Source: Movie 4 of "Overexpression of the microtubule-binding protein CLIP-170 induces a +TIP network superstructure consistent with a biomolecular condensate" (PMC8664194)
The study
The authors overexpress the microtubule plus-end tracking protein CLIP-170 in cultured cells and examine the large bright structures, called "patches", that earlier work showed appear at higher expression. They use live imaging, immunostaining and photobleaching to ask what kind of structure the patches are.

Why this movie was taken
It is part of the live description of patches, in a cell with small ones. An NIH3T3 cell (mouse fibroblast line) was transiently transfected with GFP-CLIP-170 and filmed by widefield fluorescence 24-27 h later, at 37°C. The only signal (grey) is GFP-CLIP-170; at low levels this protein is known to label growing microtubule plus ends as comet shapes. Two panels appear to show the same cell at lower (left) and higher (right) display brightness; this is not stated. The top yellow arrow marks a patch; the bottom arrow marks a second place of interest near the lower cell edge. The printed clock runs from 0 to 120 s in 41 frames (about 3 s apart). Scale bar 10 µm.

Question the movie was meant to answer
How do the GFP-CLIP-170 structures, especially those at the two arrows, behave over time in a living cell?

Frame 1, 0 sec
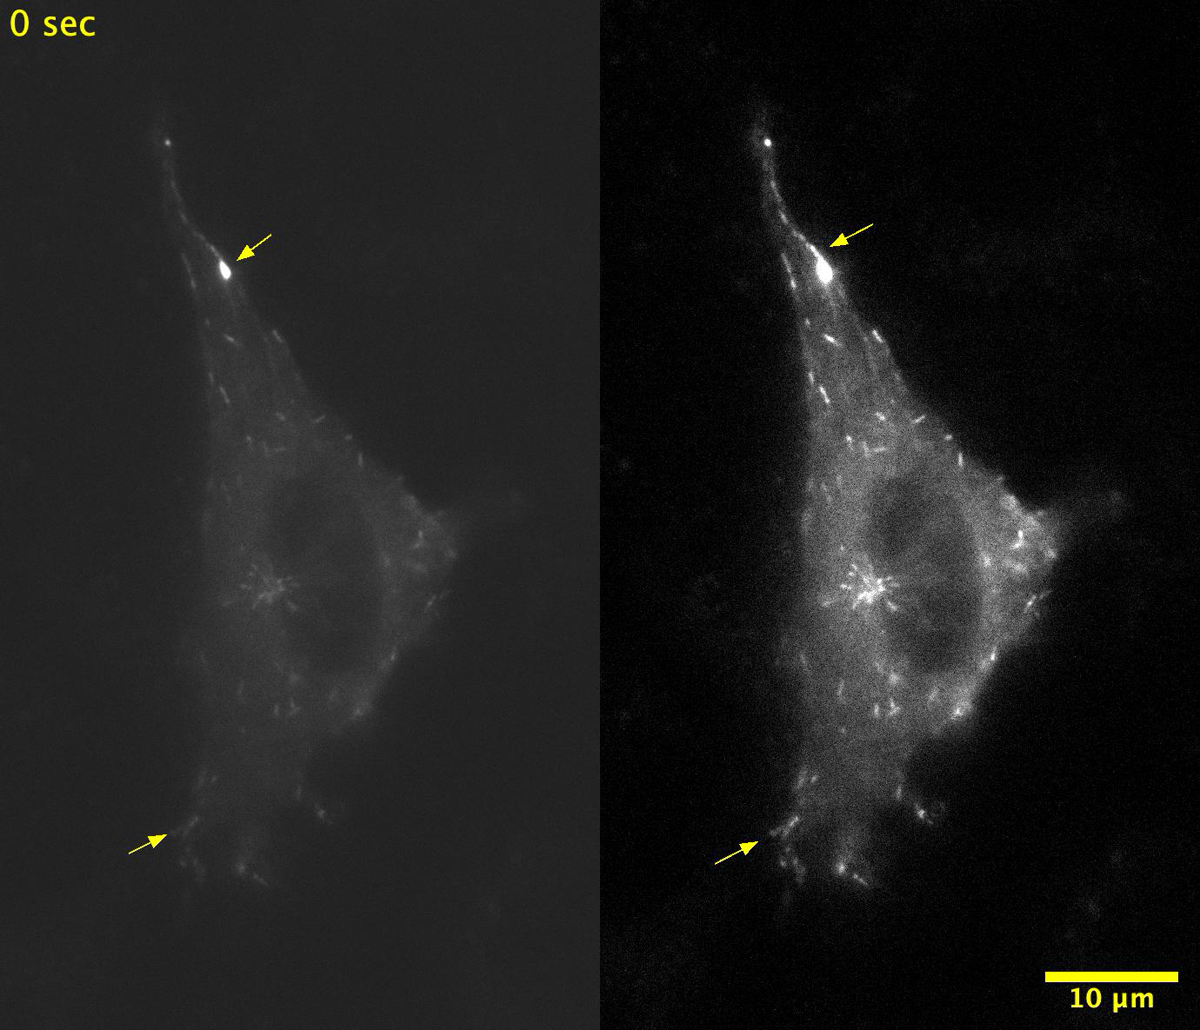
This fibroblast keeps a radial microtubule array that grows from the centrosome toward the cell edge. In other work, CLIP-170 is a dimer whose CAP-Gly domains bind EB1 and the tails of tubulin. It is recruited to freshly polymerised plus ends and exchanges there within seconds, so each comet is a zone of recent growth rather than a travelling particle. Its many weak binding sites also let it crosslink partners, so excess protein could build larger assemblies.

In this cell the tracking machinery still appears to work despite overexpression. GFP-CLIP-170 forms short comets scattered through the cytoplasm and clusters them in a starburst beside the nucleus, presumably the centrosome, where many microtubules are starting out. A diffuse pool fills the cytoplasm but is largely excluded from the nucleus, which marks an interphase cell.

The patch at the top arrow is far brighter than any comet and sits at the base of a thin process, where a line of label, probably on microtubules, runs to a small bright spot near the tip. At the lower arrow, GFP-CLIP-170 forms only small, irregular, dimmer clusters at the edge. One frame cannot tell whether the patch is a solid aggregate, a membrane-bound compartment, bunched microtubule ends or a fluid condensate; movement, shape change, fusion or splitting would help separate these.

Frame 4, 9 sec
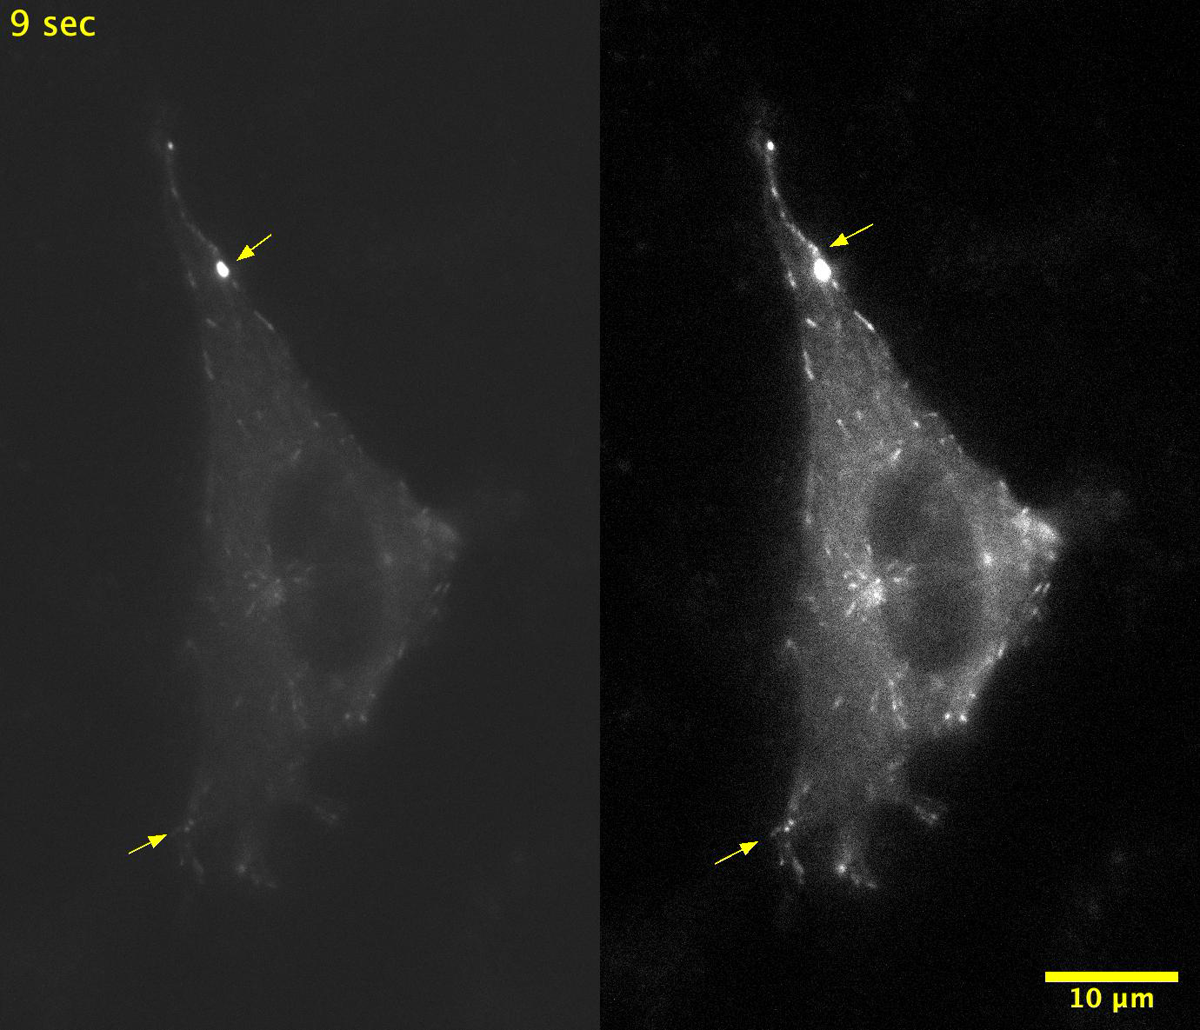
Microtubules keep growing while GFP-CLIP-170 tracks their plus ends. At the centrosome the tight starburst opens within 9 s into separate comets around a dimmer core, as expected if recently started microtubules lengthen outward. Along the margin leading to the process, a comet advances about 1.5 µm toward the tip, roughly 0.15-0.2 µm/s, within the usual range for plus-end growth in fibroblasts. Several distinct comets at the lateral corner give way to a hazier signal, perhaps because those ends stopped growing at the edge and lost their CLIP-170, although leaving focus would look similar.

The patch stays within a fraction of a micrometre of its starting place, so it does not behave like a growing end. It changes from a teardrop drawn toward the process to a rounder body. A soft, deformable material relaxing after a pull would do this, but rotation or microtubules sliding beside it could too. At the lower arrow the small clusters rearrange and one brighter spot emerges, possibly by merging, though these frames do not resolve a fusion.

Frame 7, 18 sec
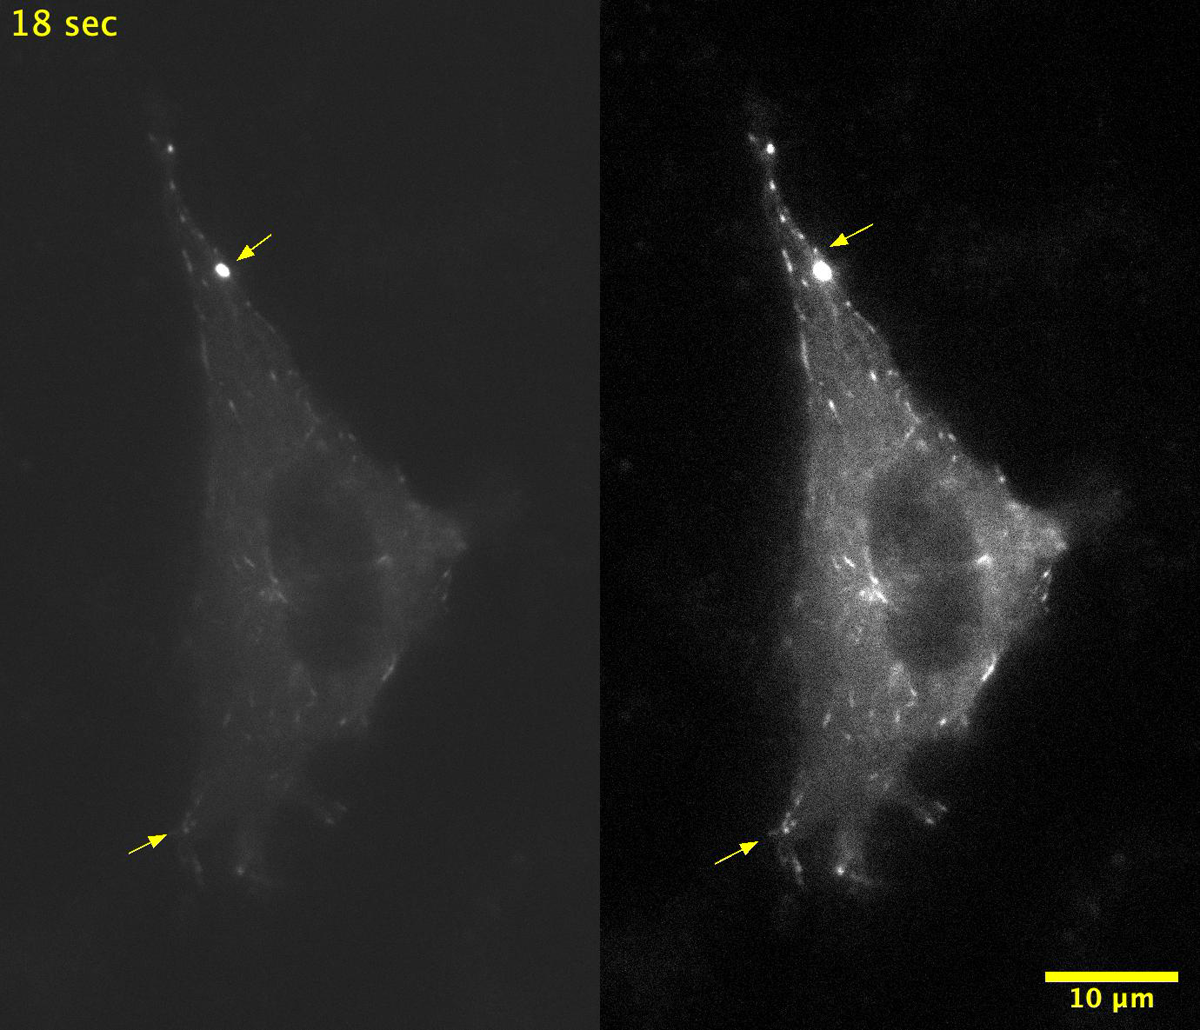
Microtubules go on growing outward while the patch stays put, so the two CLIP-170 structures are clearly behaving differently. One comet slips past the upper edge of the nucleus toward the far margin, covering about 2 µm in 9 s, and comets along that margin advance toward the process. The centrosome keeps sending out comets from its bright core. A faint line of label also crosses the nucleus from near the centrosome to a hazy spot at the opposite nuclear edge, and that spot brightens at 18 s. A microtubule lying in a groove of the nucleus is one guess.

Inside the process, the continuous line breaks into separate spots. Two of them, between the tip spot and the patch, hardly move for several seconds, although a growing end would have advanced about 1 µm, so they are stalled ends or small accumulations. The tip spot has crept about half a micrometre toward the cell body since the start, the opposite direction to the growing ends.

The patch becomes the roundest it has been, and its long axis swings by about 20 degrees, with no change in area and no visible fusion or splitting. At the lower arrow, the brighter spot keeps its place within about 0.1 µm while weaker clusters rearrange beside it, so it already outlasts a passing plus end.

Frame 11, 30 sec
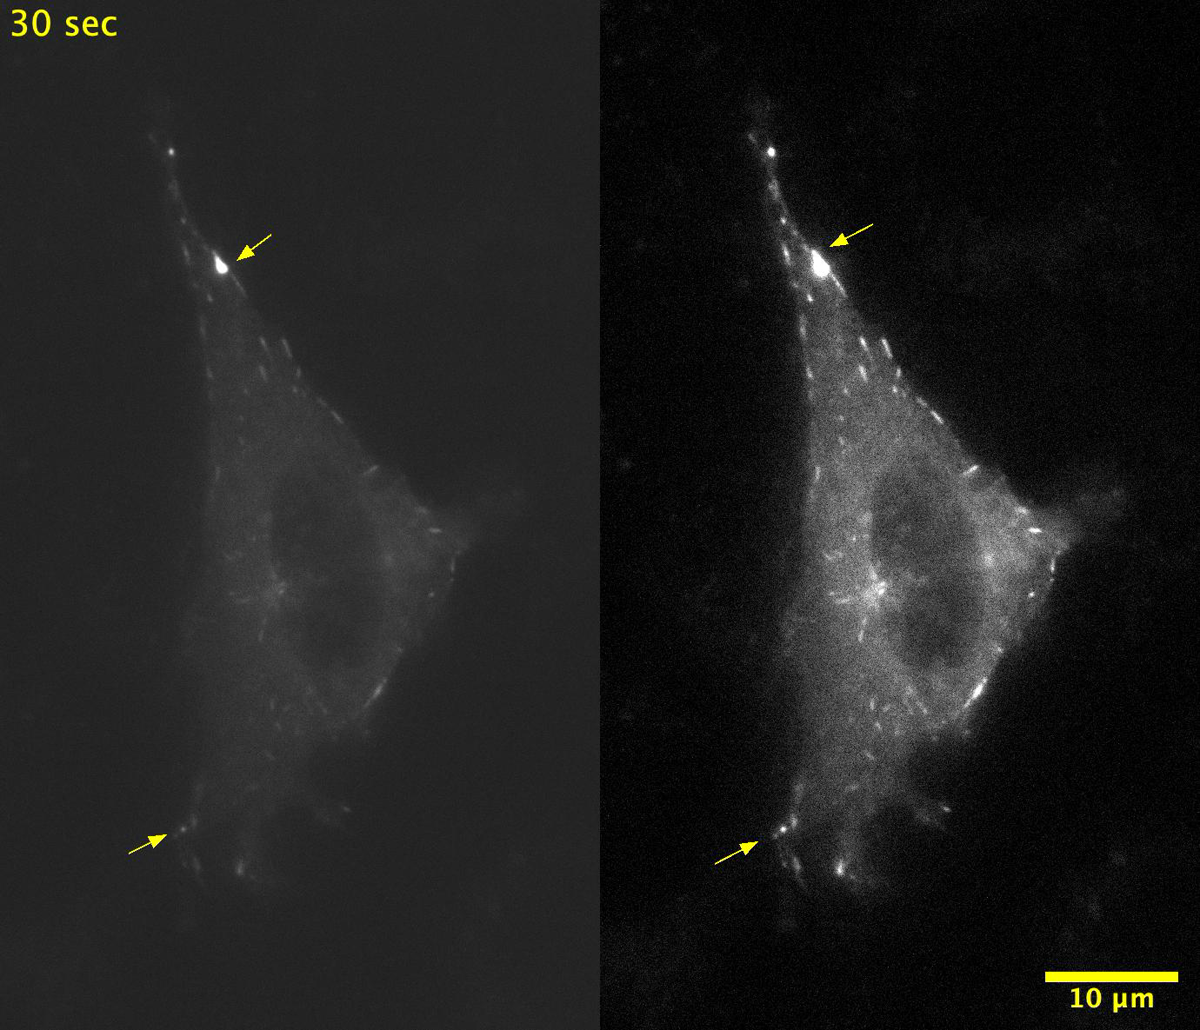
GFP-CLIP-170 at the lower arrow gathers into one compact, bright spot, a new accumulation forming within view. Two neighbouring clusters lie about half a micrometre apart at 24 s; by 27 s they have become a single brighter spot, and it keeps its place at 30 s. Merging of small assemblies would explain this, but at 3 s intervals one cluster could also have left as the other grew.

The patch deforms again while microtubules grow toward and past it. From 21 s it stretches into a teardrop pointing into the process, and its centre shifts about a third of a micrometre that way. Having rounded up earlier, it changes shape reversibly, which fits a soft, deformable body better than a rigid aggregate. Rotation or unresolved comets overlapping its tip remain possible.

One comet climbs the margin about 2 µm in 12 s and reaches the patch's flank. The patch began elongating before this comet arrived, so its contact is unlikely to be the cause; force along other microtubules is a guess. Two more comets run nearly parallel toward the process. Comets radiate again from the centrosome, and a bright one enters the lateral corner.

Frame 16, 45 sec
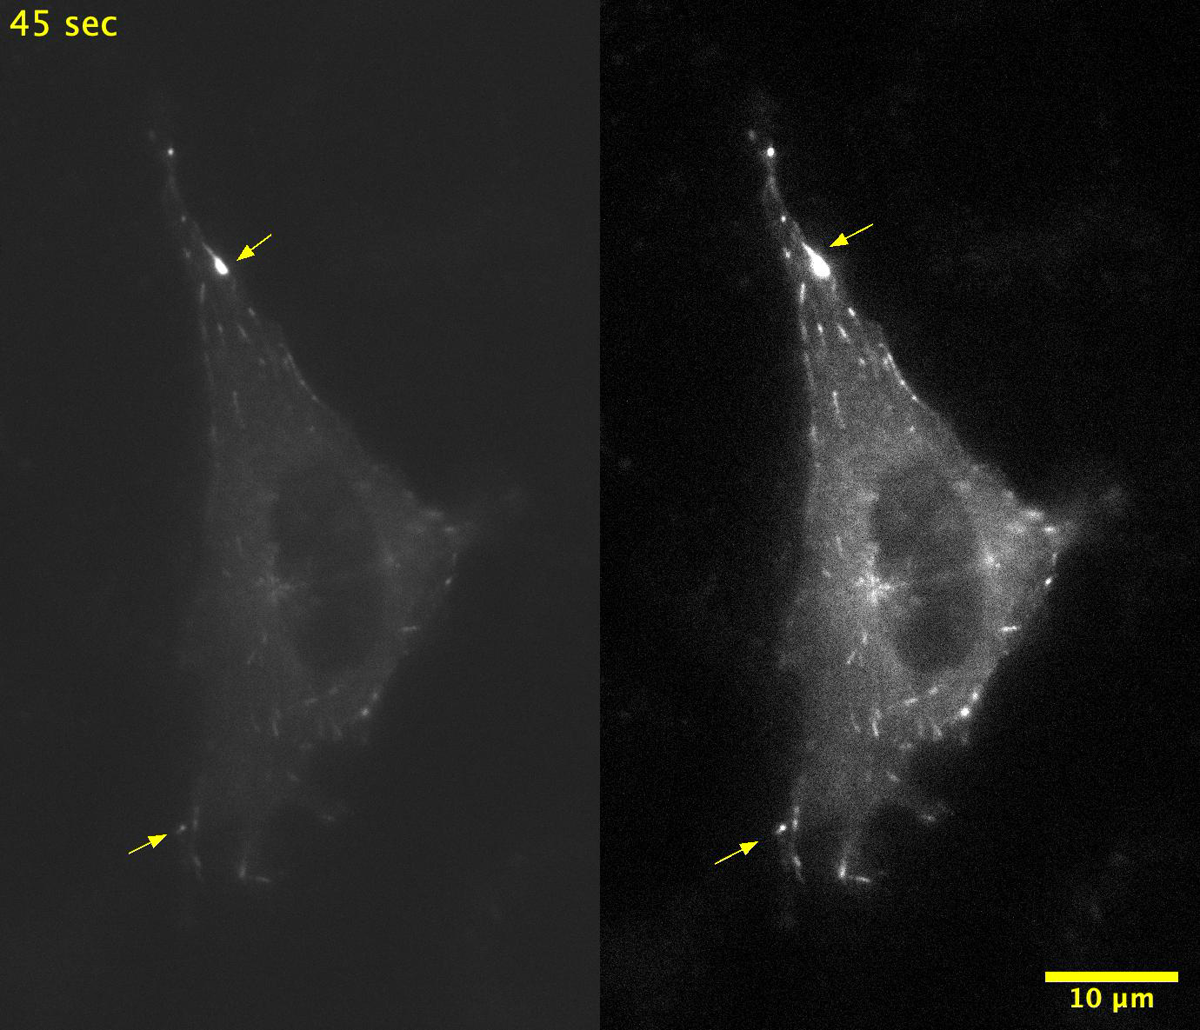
The patch stays drawn out without leaving its place. Its body remains about twice as long as wide throughout, roughly 1.4 by 0.7 µm, while the thin tail toward the process shortens until 39 s and then extends about 1 µm by 45 s. That is about 0.17 µm/s, the speed of nearby comets, so the tail is probably a growing plus end emerging from the patch rather than patch material alone. The body is the safer sign of deformation, and no fragment visibly pinches off.

Around it, microtubules keep growing: comets beyond the nucleus fan in toward the process at about 0.16 µm/s. A new comet approaches the lateral margin end-on, and along the lower margin an elongated one becomes a compact spot while creeping on, perhaps as growth slows at the edge.

At the lower arrow, the new spot holds its position and brightness throughout while the labelled ends beside it rearrange. A growing end would have moved more than 2 µm, so this is a small, stable accumulation. In the process another spot also holds still, suggesting that more than one small assembly is parked there. The centrosome keeps sending out comets, so tracking continues alongside these accumulations.

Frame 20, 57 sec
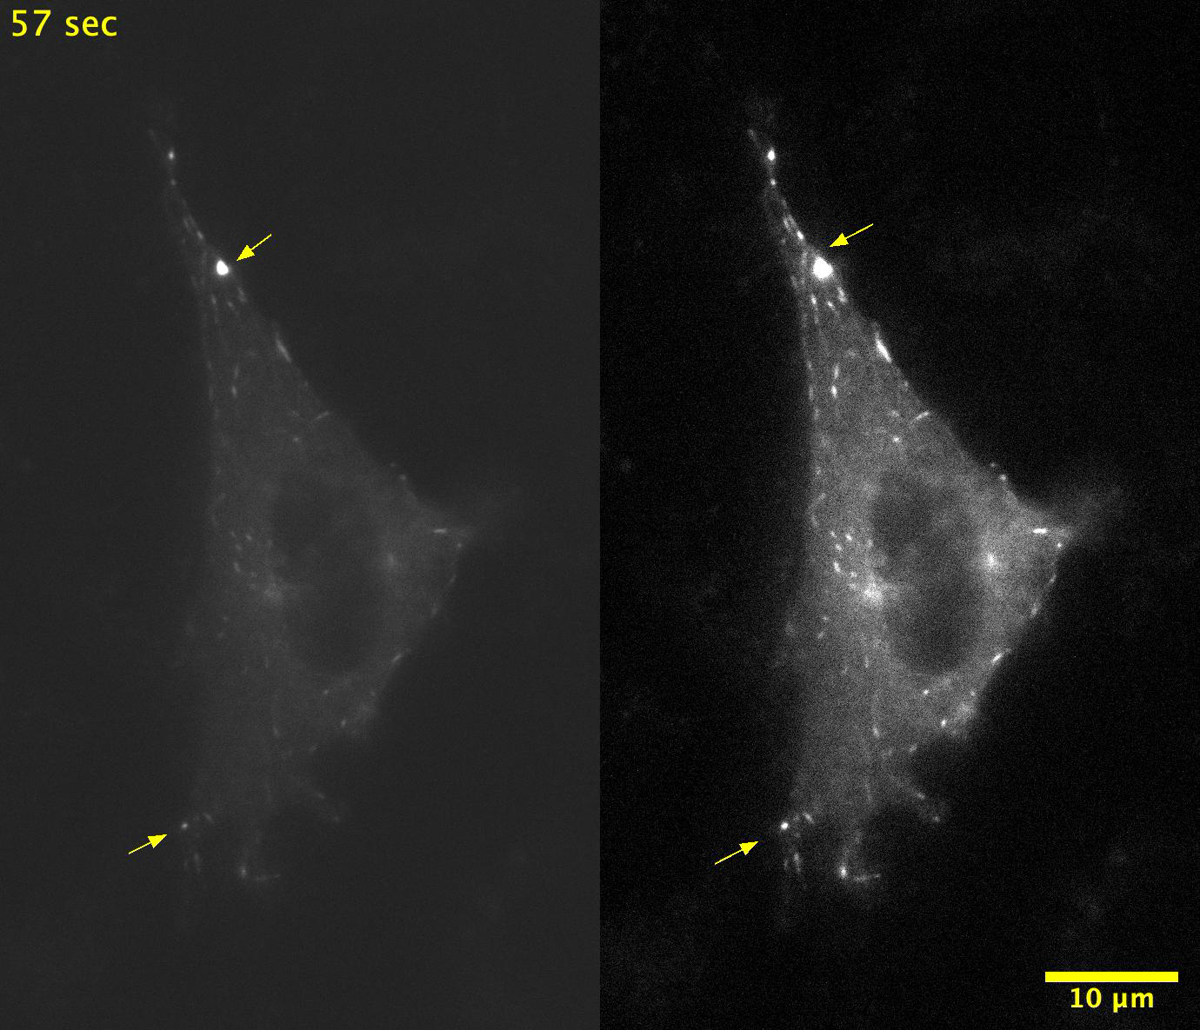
The patch recovers a compact body while staying in place: between 45 and 57 s it shortens from about 1.45 to 1.1 µm and widens, which again fits a soft, deformable assembly. Its tail toward the process does not simply retract. The tail extends until 48 s, separates, and continues outward as spots moving along the process, so at least part of it was a growing plus end leaving the patch's side. Another spot, about 2 µm beyond the rounded body, appears by 54 s and stays there. A piece budding off the patch is not resolved.

Farther down the same margin, GFP-CLIP-170 gathers into a brighter, elongated spot that scarcely advances, perhaps because several plus ends converge there or a new accumulation begins. Brightness alone does not make a patch: the compact spot on the lower margin has largely faded, as expected when growth stops and label leaves.

Microtubule growth continues, with comets spreading from the centrosome mainly toward the process side, and one entering the lateral corner at about 0.12 µm/s. At the lower arrow, the spot still holds while neighbouring ends rearrange, supporting a small, stable accumulation.

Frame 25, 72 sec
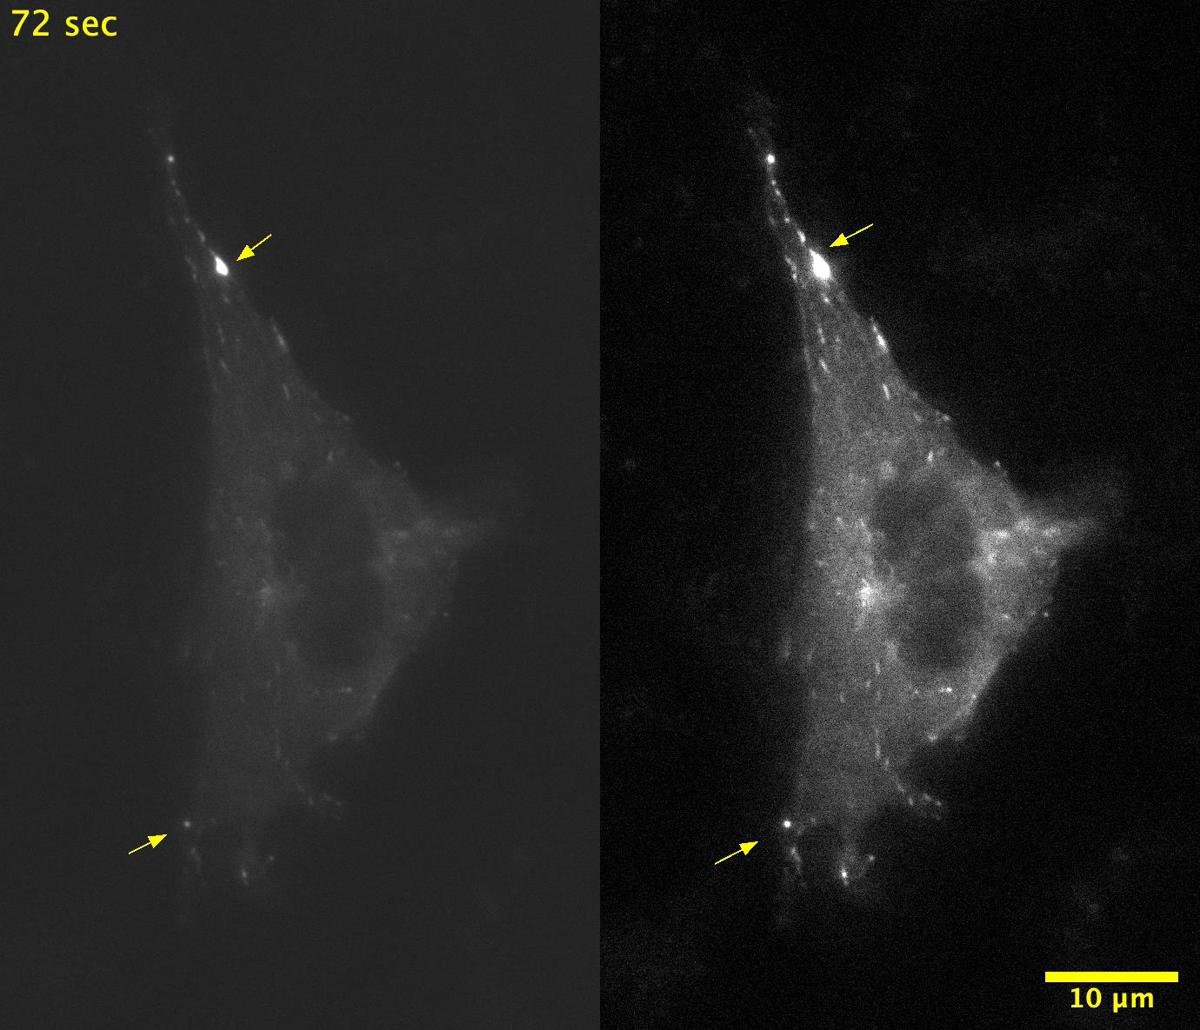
The patch draws out again while holding its place: it stays rounded until about 66 s, becomes irregular at 69 s, and is a clear teardrop pointing into the process at 72 s. This new lengthening fits a soft body under varying pull. Labelled ends beside it may still contribute to the taper, but one of the spots beyond its tip has not moved since about 54 s, so it is not a passing end. No piece separates.

Farther down the margin, the elongated accumulation resolves into two or more spots in line by 66 s, then they run together again. This favours several plus ends sharing one track over my suggestion of a new patch. Behind them, another comet advances at roughly 0.13 µm/s.

At the lateral corner, the bright comet gives way to haze, either because growth stopped and CLIP-170 left or because this region lost focus. The centrosome keeps a bright core but shows few separate comets from 60 to 72 s, about half as many as at the start. Fewer microtubules are probably starting out, although a slight loss of sharpness across the cell near 69-72 s may hide some. At the lower arrow, the spot persists at full brightness as neighbouring ends fade, making a small, stable accumulation more convincing.

